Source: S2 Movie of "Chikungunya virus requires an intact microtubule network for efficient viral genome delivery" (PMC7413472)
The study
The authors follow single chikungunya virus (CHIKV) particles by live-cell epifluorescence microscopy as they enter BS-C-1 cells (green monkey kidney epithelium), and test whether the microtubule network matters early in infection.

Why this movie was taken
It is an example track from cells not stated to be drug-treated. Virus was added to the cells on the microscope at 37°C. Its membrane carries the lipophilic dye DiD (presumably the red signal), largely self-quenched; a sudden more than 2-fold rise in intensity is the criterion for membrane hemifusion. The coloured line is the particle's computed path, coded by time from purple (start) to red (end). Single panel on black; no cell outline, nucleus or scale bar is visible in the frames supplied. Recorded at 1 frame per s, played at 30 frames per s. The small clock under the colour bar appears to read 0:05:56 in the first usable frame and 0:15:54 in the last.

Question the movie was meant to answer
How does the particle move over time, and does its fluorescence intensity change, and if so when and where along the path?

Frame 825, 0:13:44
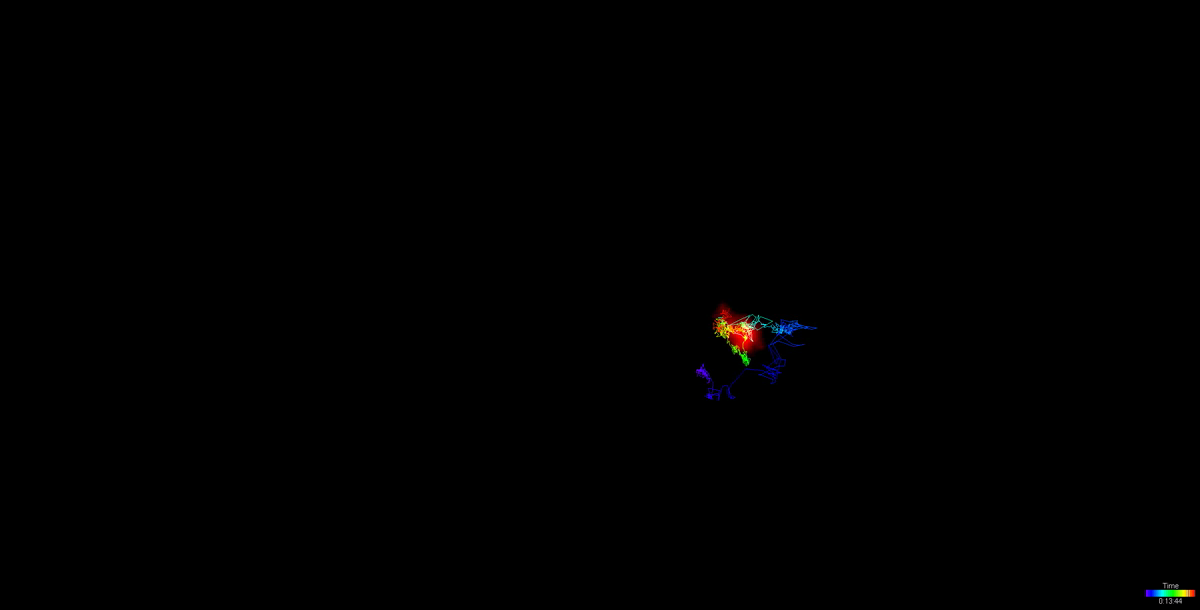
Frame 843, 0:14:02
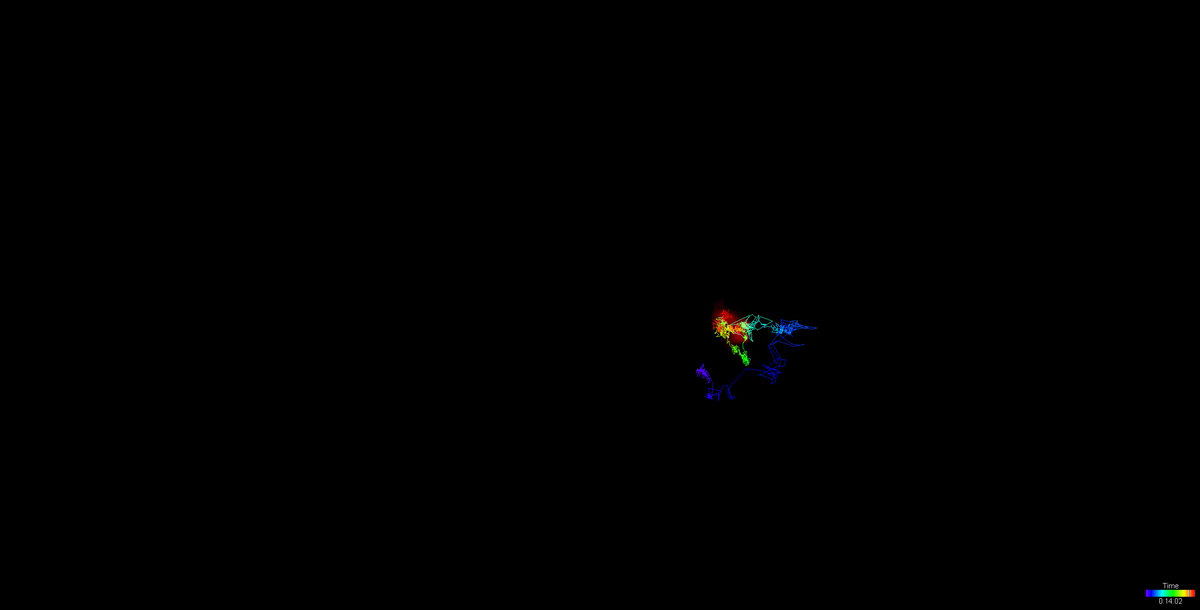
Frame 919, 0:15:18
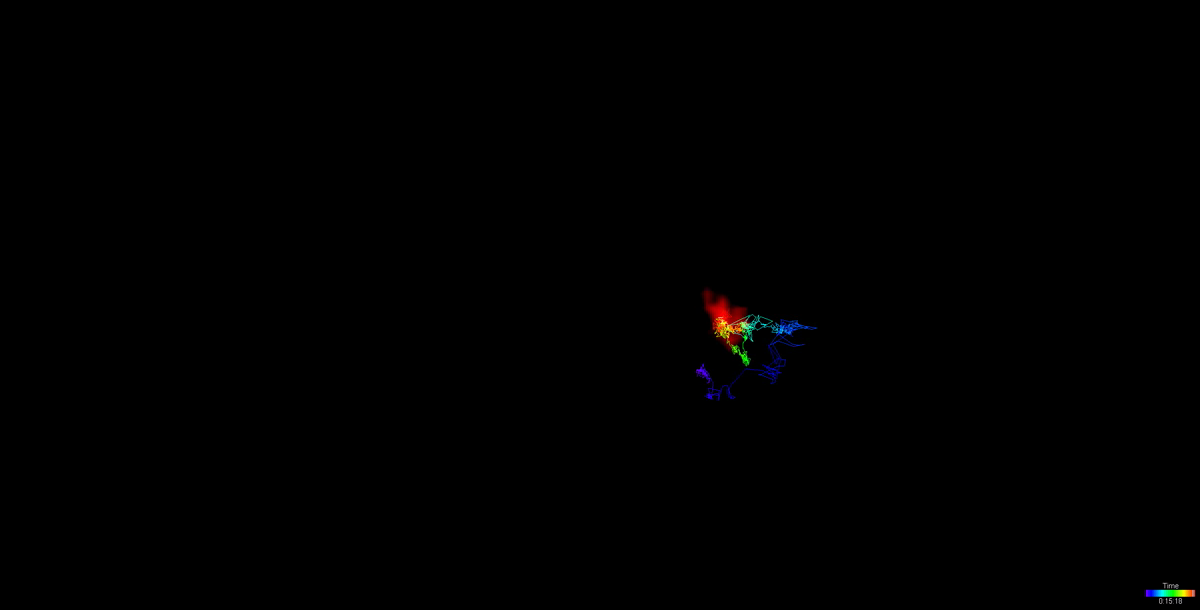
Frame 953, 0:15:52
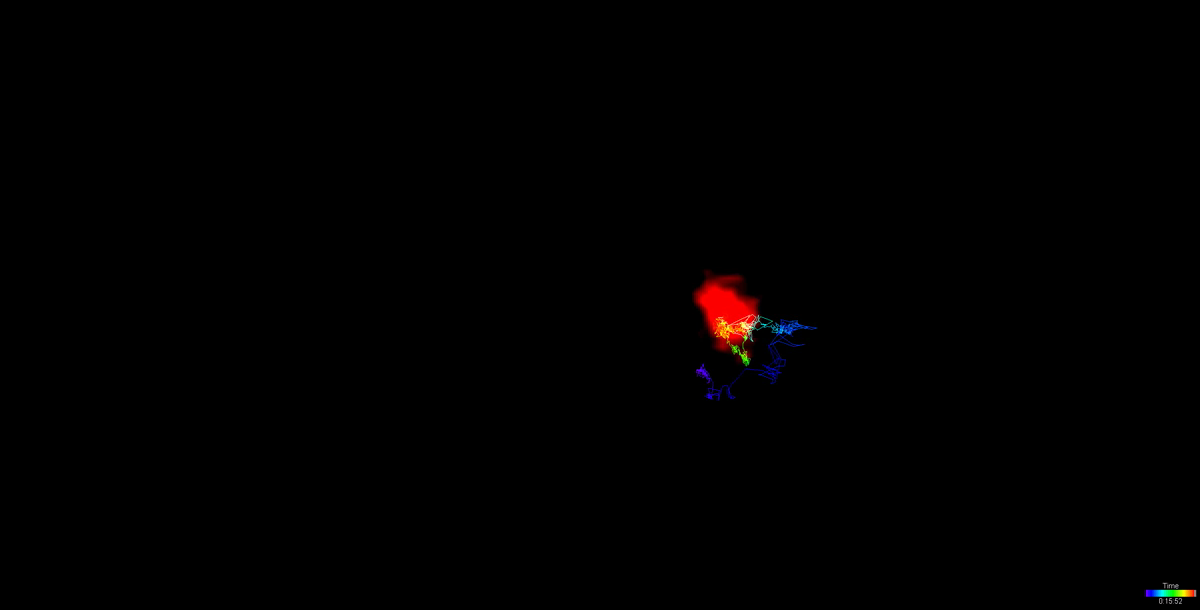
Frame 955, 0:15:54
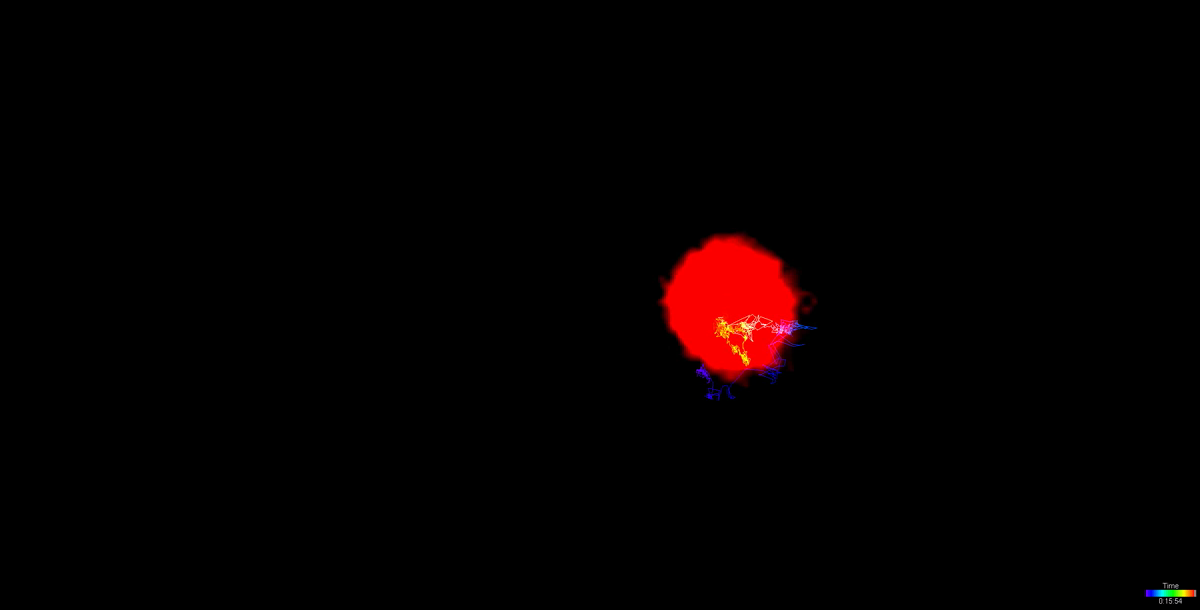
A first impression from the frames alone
Probable hemifusion is preceded by a staged brightening, not a single step from the quenched level. Seen: DiD is weak at about 0:15:02 (frame 903), strong at 0:15:18 to 0:15:36 (frames 919 to 937), brighter again at 0:15:52 and saturated at 0:15:54. From established knowledge, opening of the outer leaflet usually gives a fast dequenching step. Inference: a precursor could be a restricted hemifusion stalk that leaks DiD slowly before it widens, or two virions in one compartment fusing in sequence. The dull alternative is that the particle came into focus first and fused afterwards. The final rise, given in the notes as at least sixfold in 2 s and thirtyfold over the minute, is large enough to make a multi-particle source worth testing.

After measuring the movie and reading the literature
Virus dot brightens slightly before its fusion flash
One chikungunya virus particle brightens a little in the minute, and again in the last six seconds, before the flash that marks membrane merging; most of this only regains brightness it had earlier, the movie's contrast probably exaggerates it, and its cause cannot be tested here.

Said first: the cause cannot be tested here. There is no second viral label, no raw data, no neighbouring particle and no blocked-fusion control.

When a virus membrane packed with self-quenched dye merges with an endosome, the dye dilutes and the particle flashes. Did this chikungunya particle brighten in stages first?

Yes, in part. Red signal rises from a median of 43k (frames 881-909) to 105k (919-937) and 123k (939-947), then 286k, 308k and 434k at 949, 951 and 953, and a saturated 2.96 million at 955. The spot stays in place. It is a noisy ramp and a six-second shoulder rather than a ladder: frame 923 drops to 48k.

The whole movie changes its meaning. The first reader's stills began at frame 357. Earlier, the same particle sat at a median of 119k (frames 61-240), and 19% of samples before 881 match the 'strong' stage. Isolated frames at 277 and 355 reach 540k and 519k without fusion; 357 is nearly black. So the minute-long rise regains earlier brightness; only the run of three consecutive high samples stands out.

Its size is probably exaggerated. The display has a floor and a ceiling. Movie S3 appears to be the particle plotted in Fig 3A-VI. As a ruler, that trace turns the apparent thirtyfold rise into about 1.7-fold over the minute, 1.6-fold in six seconds, then a step of at least 3.5-fold. This assumes similar display settings. Against a pure display effect, S3's own plotted climb is about fivefold.

A clear pre-step shoulder occurs in 2 of 4 particles: S2 and S3. S1 is unclear; S4 jumps in one frame. In S3 the particle is moving fast then, which could change focus; in S2 it is not.

Best supported, at about 55%, is a dominant fast step on a fluctuating baseline, focus and background being inferred causes. A brief restricted-hemifusion leak (20%), dequenching without fusion, two virions, or illumination remain open. Two counts speak against my reading: the shoulder recurs in S3, and it is consecutive in S2.

The paper defines fusion as a sudden rise; I found no comment on precursors. Two of its six plotted traces (IV, VI) climb slowly first, and I, II and V keep rising afterwards. S2 is not plotted. The nearest paper opened, on influenza, already reports slow DiD dequenching, discusses restricted lipid flow, and corrects for focus with a second dye (PMC3974867). What is left as new is at most a six-second shoulder of unknown cause in two particles.

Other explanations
1. Real lipid leak through a restricted hemifusion stalk for ~6 s (949-953): about 20%. For: consecutive rise at a steady position, a shoulder in S3 too, restricted lipid flow discussed for influenza. Against: absent in S4, not clear in S1, size within earlier excursions. Needs raw data, second label and a blocked-fusion control: not run.
2. Slow dequenching without fusion (bleaching of self-quenched dye, dye transfer) for the ramp: about 10%. For: trace IV climbs over ~300 s; S3/trace VI climbs over ~170 s. Against: S2 falls as well as rises. Not tested.
3. Two virions in one compartment fusing in turn: about 10%. For: two-lobed blob at frame 903; S1 and S4 show a second increment after the main step (291/301, 99/100); plotted traces I, II and V also go on rising after the first jump. Against: no stable first plateau before the step in S2, lobes are near threshold, authors chose dim particles (40 a.u. or less) as single. Post-step rise also fits dye spreading.
4. Field-wide illumination change: about 5%; not testable, no other particle visible.

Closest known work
Nearest: PMC3974867 (passages opened): single DiD-labelled influenza virions in endosomes; dequenching usually takes minutes, fast events are uncommon; discusses restricted lipid diffusion through early intermediates; corrects focal-plane fluctuation with a second surface dye. Same: gradual DiD rise at one endosomal particle, same two candidate causes. Different: influenza, other cells; a ramp or shoulder before a fast step was not described in the passages read. Left as new: at most a ~6 s shoulder before the step in two chikungunya particles, cause unknown.
PMC2592694 (passages opened): dengue, DiD, BS-C-1 cells; only particles roughly in focus with more than fivefold rise analysed; no precursor found in the passages read.
PMC8877538 (passages opened): chikungunya on planar bilayers, one timed onset of dye escape per particle; no precursor found in the passages read.
PMC4293572 (not opened, abstract only): West Nile VLP hemifusion kinetics.
The group's 2016 chikungunya tracking paper (ref 5) was not found in the open set, so prior plotting there cannot be excluded.

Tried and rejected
Checks looked at the wrong part of the frame: the supplied stills were cropped, the object is near x 650-860, y 220-420; redone. A check ran out of memory; redone in a check. Spot-width refocusing test rejected because threshold and saturation distort width. A Gaussian-tail estimate of the true step was not used because contour spacing differs between frames 953 and 955. Only every second frame of S2 and S3 was decoded, so step timing is good to 2 s. Temporal smoothing as a cause was rejected: single-sample blackouts and spikes stay sharp. The ruler rests on my matching of S3 to trace VI, eye-read values, and an assumption about S2's display. My first draft called all six plotted traces single-step; traces I, II and V do not support that fully and the claim is withdrawn.

